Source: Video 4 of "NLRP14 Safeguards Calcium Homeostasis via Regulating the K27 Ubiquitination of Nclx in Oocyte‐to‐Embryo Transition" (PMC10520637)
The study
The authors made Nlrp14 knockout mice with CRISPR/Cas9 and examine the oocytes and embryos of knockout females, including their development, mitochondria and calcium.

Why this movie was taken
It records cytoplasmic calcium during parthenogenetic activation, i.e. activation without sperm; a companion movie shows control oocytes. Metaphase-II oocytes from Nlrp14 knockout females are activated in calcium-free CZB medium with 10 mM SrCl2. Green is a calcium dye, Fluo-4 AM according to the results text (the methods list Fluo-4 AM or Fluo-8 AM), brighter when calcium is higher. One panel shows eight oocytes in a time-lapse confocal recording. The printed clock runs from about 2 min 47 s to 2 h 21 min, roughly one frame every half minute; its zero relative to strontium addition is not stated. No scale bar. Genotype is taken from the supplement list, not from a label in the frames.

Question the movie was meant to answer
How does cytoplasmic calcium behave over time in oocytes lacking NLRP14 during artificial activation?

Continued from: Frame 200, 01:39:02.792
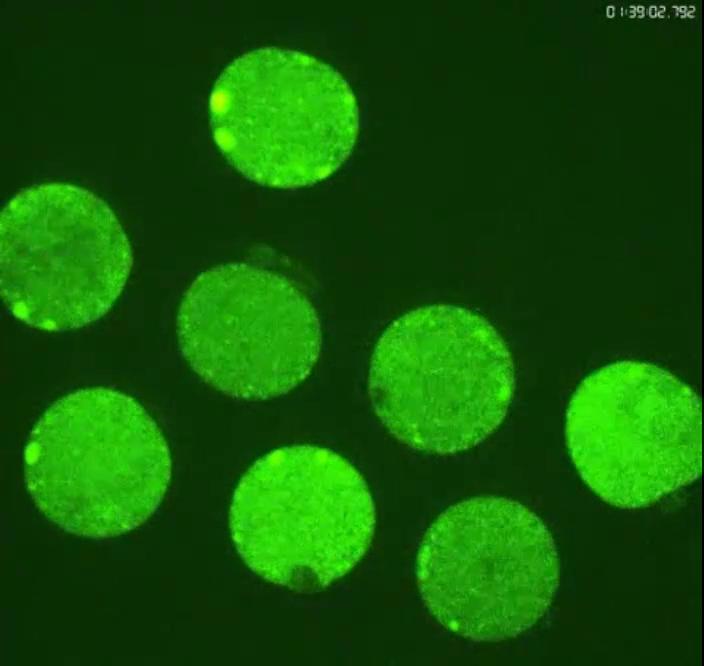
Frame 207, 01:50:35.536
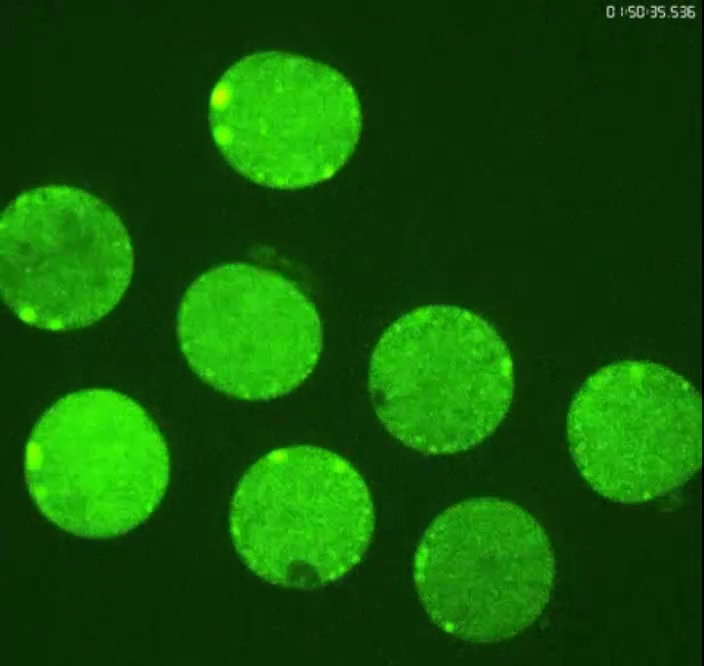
Two more eggs now renew their calcium signal while three others bring theirs down, so release and removal still alternate, separately in each egg. The central egg and its neighbour with the single large cortical spot are both brighter throughout at 1:50:35. The second responder, the egg below the central one and the lowest egg have all dropped back to about the level they held before their recent rises. Opposite changes in nearby eggs argue against altered illumination. SERCA and plasma-membrane pumps have probably cleared calcium in the three falling eggs, while IP3 receptors have reopened in the rising ones, although strontium entry could add to those signals.

The clock stays at 1:39:34 and then jumps eleven minutes, so the speed of these changes and any intervening spikes are unknown.

Six of the eight eggs have now shown a renewed rise, all but the uppermost egg and the one between the central egg and the second responder. Renewal is thus widespread but infrequent in each egg. The dye-poor region below the central egg persists as calcium falls, so it is not a calcium feature.

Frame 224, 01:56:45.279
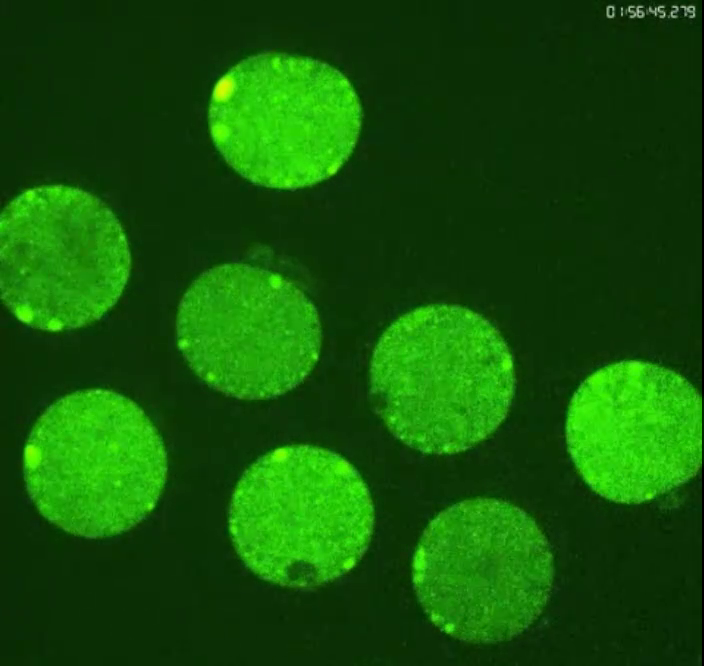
The second responder raises its calcium again, its second renewed rise seen here, while two eggs that rose in the last interval bring theirs down. It is still low at 1:55:02 and bright throughout by 1:55:38, about half a minute, as expected if IP3 receptors reopened together on refilled ER; it then starts to fade slowly. This rise comes about 17 minutes after its previous recorded one, though gaps could hide others. The side facing its neighbours is again brighter, as it was at rest, which fits uneven organelles, dye or focus.

The egg with the large cortical spot drops in one step by 1:53:54. The central egg sags from 1:50:35 and then drops to its earlier level by 1:55:02. SERCA and plasma-membrane pumps are probably doing this, with receptor closure setting the final step, so these eggs can clear calcium down to their raised baseline within minutes. As the central egg's cytosol dims, cortical spots stand out, suggesting dye in separate compartments, although focus may contribute.

The other five change little. A thin dye-containing rim now seems to enclose the dye-poor region below the central egg, modestly favouring a vacuole over an outside body.

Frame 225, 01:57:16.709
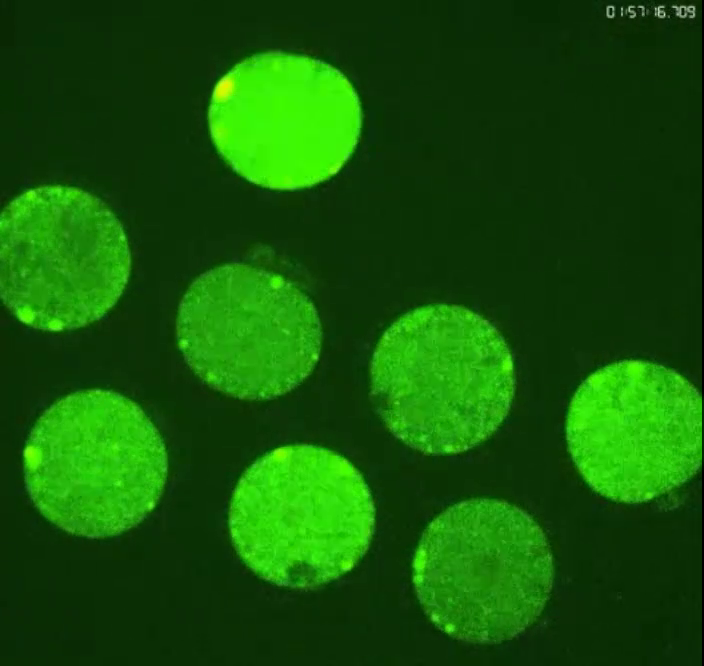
The uppermost egg now fires an abrupt, very strong calcium release, the seventh of the eight eggs to show a renewed rise. Its cytoplasm goes from its usual raised level to uniformly bright, near the display limit, within 31 seconds. That speed fits IP3 receptors opening together, each release of calcium triggering more. If so, its ER had refilled despite the long elevation, so SERCA and its ATP supply work at least well enough for a large spike without NLRP14.

Failing ion control is an alternative, since the small bodies brightened before losing their dye, but this egg keeps its dye and smooth outline. Whether calcium falls again will help decide. Being so near the display limit, the true peak and any wave may be compressed.

The egg below the central one steps up in the same 31 seconds, by about as much as in its rise at 1:37:23, so it is probably releasing again too, weakly. The two eggs are not neighbours, and the other six stay near their previous levels. Chance timing is therefore a simpler explanation than a signal passing between them.

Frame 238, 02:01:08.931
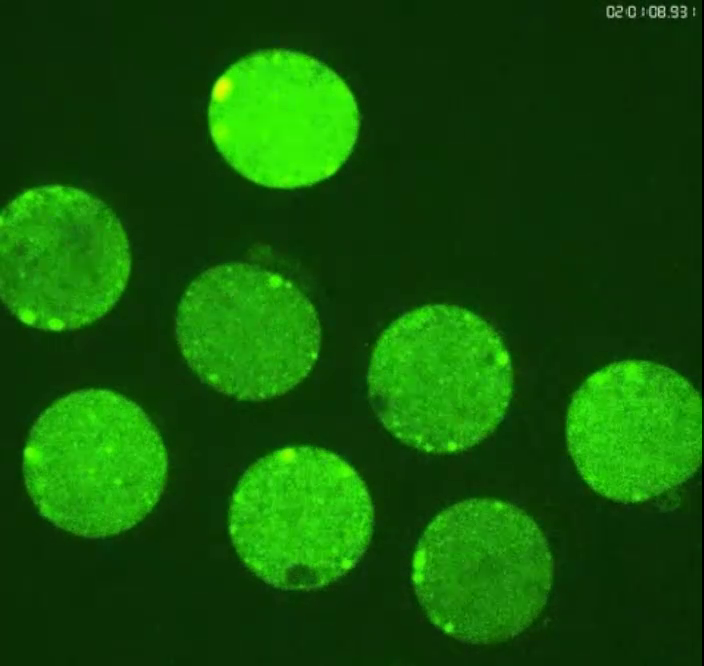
The egg between the central egg and the second responder now completes a calcium spike, the clearest rise and fall recorded so far, and becomes the last of the eight to show a renewed rise. It brightens throughout by 1:57:49, within 33 seconds, sags slowly for nearly three minutes, then drops in one step between 2:00:33 and 2:01:08 to its starting level. The steep rise fits IP3 receptors driving one another open. The slow sag and sharp end fit release that wanes and then shuts off, letting SERCA and plasma-membrane pumps win, helped perhaps by mitochondrial uptake. This weakens a general failure of clearance as an explanation for the long plateaus: this egg can return calcium to its elevated baseline in about three minutes, much as control eggs end their spikes. It does not reach its original resting level.

The egg below the central one ends its weaker rise in the same half-minute, after nearly four minutes. The uppermost egg, in contrast, stays very bright for four minutes, dimming only slightly. Release or strontium entry still nearly matches removal there, or its ion control is failing; it keeps its dye and outline.

The second responder fades steadily. The remaining eggs change little.

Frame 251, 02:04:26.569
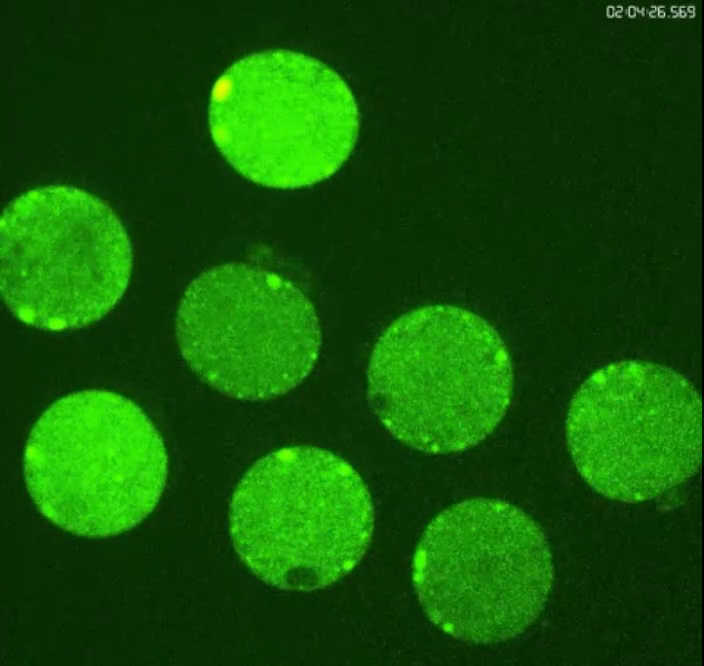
Two eggs release calcium again within the same 33 seconds. The egg with the single large cortical spot brightens throughout between 2:01:08 and 2:01:41, its second recorded renewal after it cleared the last one by 1:53:54. The first responder rises with it, its third recorded renewal, and is again brightest toward the cortex. Both peak at once and then fade slightly, staying well raised at 2:04:26. A fast rise with a slow decline fits IP3 receptors opening on ER that SERCA had refilled, while pumps only partly catch up. Strontium may add to the signal, and any wave was missed.

The second responder flickers up at 2:01:41 and then drops in one step by 2:02:14, about six and a half minutes after its rise, so removal now outpaces release there. The uppermost egg loses a little brightness but remains very high after seven minutes. It keeps its dye and outline, so prolonged release is still possible, though failing ion control is not excluded.

The others change little. All eight eggs have now renewed their calcium signal at least once, so none is locked permanently on its first plateau.

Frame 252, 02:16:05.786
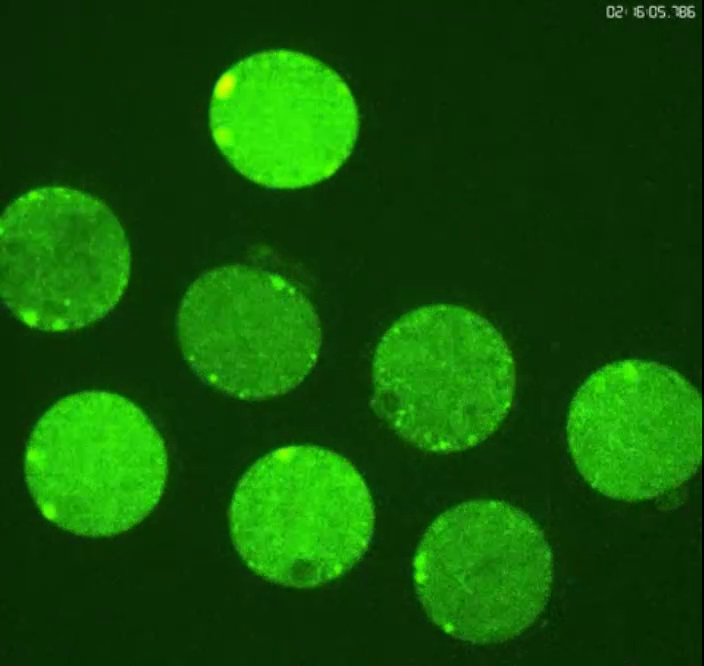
The first responder has brought its calcium down from the rise it began at 2:01:41. Its whole cytoplasm is dimmer while its main cortical spots stay bright, which argues against focus loss or bleaching. SERCA and plasma-membrane pumps probably outpace release there. The egg below the central one and the second responder both rise modestly. I have only the two ends of this nearly twelve-minute interval, so speeds and complete spikes are unknown.

The uppermost egg and the egg with the large cortical spot are still very bright. If unbroken, these elevations have lasted about 19 and 14 minutes, much longer than the three-minute recovery of the egg between the central egg and the second responder, or the roughly one to three and a half minutes of complete control rises. Sustained strontium entry, weak pumping or repeated release could explain them; both eggs keep their dye and outlines.

In that faster-recovering egg, the cortex now bulges slightly over a rounded dye-poor body. A dye-poor region has lain near this stretch of cortex for much of the recording, so a vacuole or bleb is the simpler reading. An emerging second polar body, which would mean meiotic exit, fits too without a DNA label.

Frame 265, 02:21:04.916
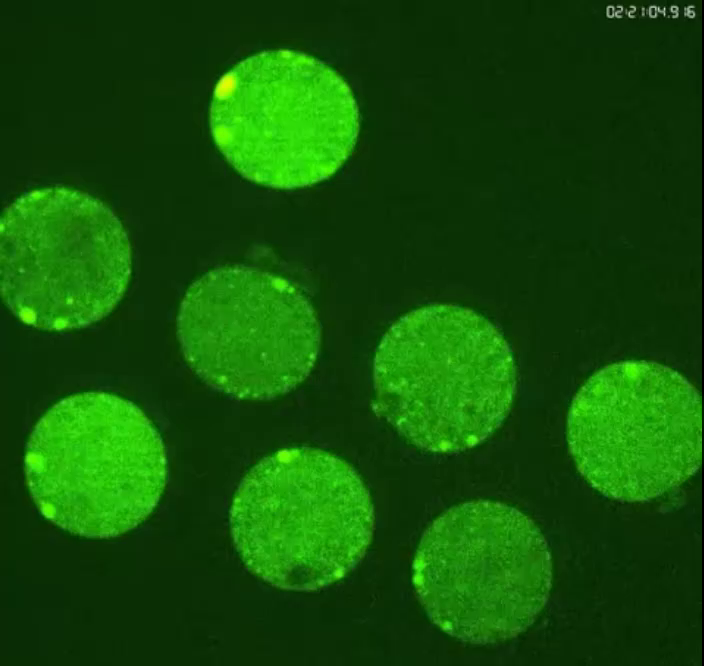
The first responder fires once more, modestly, and clears within minutes: it is brighter throughout at 2:18:21 than at 2:16:05, then drops by 2:20:00. The rise lasts at most about four minutes, so release through IP3 receptors can still be started and stopped here. The egg below the central one loses its modest elevation in two steps, by 2:18:21 and 2:20:00. The uppermost egg and the egg with the large cortical spot fade slowly but stay high. Cortical spots stay bright, so pumping probably contributes, although slow dye loss or bleaching could add to the gentle fall. Control eggs fade too in their later frames.

The small bulge on the egg between the central egg and the second responder neither grows much nor pinches off, and its dye-poor body fades. This gives no added support for polar-body extrusion, though focus drift or slow progress could explain it.

Overall, eggs without NLRP14 can release and clear calcium, but their first rises come late, often become long plateaus, and renew irregularly. Control eggs on the matching clock start earlier and fall back within minutes. That points to altered calcium handling, though one field of each genotype cannot establish its cause.

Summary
Strontium probably enters these arrested eggs and sensitises IP3 receptors until calcium release from the ER feeds on itself. SERCA and plasma-membrane pumps, which need ATP, then lower calcium again. All eight eggs were quiet to 19:06 and still quiet at 30:48, with the interval between unrecorded; their resting signal stepped up across it, perhaps because strontium arrived then. First recorded cell-wide rises followed at 33:05, 36:26 (peak of a ramp), 37:02, 38:10, 41:27, 44:13 and 48:41; the central egg rose unseen between 48:41 and 1:00:18. Most took under about 35 seconds, as expected of self-amplifying release. The eggs then stayed above rest for the remainder of the recording. Renewed rises were added on top: the first responder (1:06:20, by 1:28:13, 2:01:41 and by 2:18:21), the lowest egg (1:36:15), the egg below the central one (1:37:23, 1:57:16), the second responder (1:39:02, 1:55:38), the central egg (by 1:50:35), the large-spot egg (by 1:50:35, 2:01:41), the uppermost egg (1:57:16) and the egg between the central egg and the second responder (1:57:49). All eight eggs therefore renewed at least once. Two remained bright at the end.

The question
Cytoplasmic calcium in eggs lacking NLRP14 rises late, stays elevated for long periods, and renews irregularly, with each egg following its own course. The control movie carries a clock and gaps that match within about two seconds, so it was probably recorded in the same run. Four of its six eggs were already raised at 30:49 and all six by 36:28. The first rises caught at 30:49 were largely over by 33:06, and complete rises lasted about one to three and a half minutes. Control eggs showed about five recorded rises each by 2:17; these eggs showed about three. The comparison suggests delayed first release, prolonged plateaus and fewer distinct spikes without NLRP14. It does not suggest a total failure of release or clearance, since one egg rose at 1:57:49 and was back at its elevated baseline by 2:01:08. In other work, eggs short of ATP respond poorly to strontium and often fail to recover after a calcium rise (PMC7846092), so weak ATP supply is one possible cause. Nothing here reports ATP or mitochondria. Sustained rises also occur in some normal mouse eggs in 10 mM strontium (PMC7846092). Gaps of about 11–12 minutes hide spikes, strontium timing is unstated, and single-wavelength dye and one field per genotype limit the claim.

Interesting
The uppermost egg is nearly round at 1:12:28 (short to long axis 0.97), then flattens to 0.92 by 1:28 and 0.88 by 1:50:35, before its strong release at 1:57:16. It stays oval and bright to the end. Cortical actomyosin contraction might accompany or precede altered ion handling. The shape change is fairly certain; its cause is not, and rotation could contribute. Imaging F-actin and calcium in three dimensions, with a viability dye, would test this.

Small bodies beside two eggs brighten and then lose their signal within about half a minute while the eggs stay quiet. The second responder's fragment loses its dye about a minute before that egg rises. Independent ion failure and rupture are likely; a link to the egg's rise is speculative. Laser-rupturing fragments during imaging would test it.

Dye-poor bodies persist or reappear through calcium changes, and one egg forms a small cortical bulge over such a body by 2:16:05. Vacuoles, degenerating bodies or stalled polar-body extrusion are possible; I cannot choose. DNA, tubulin and membrane labels would distinguish them.

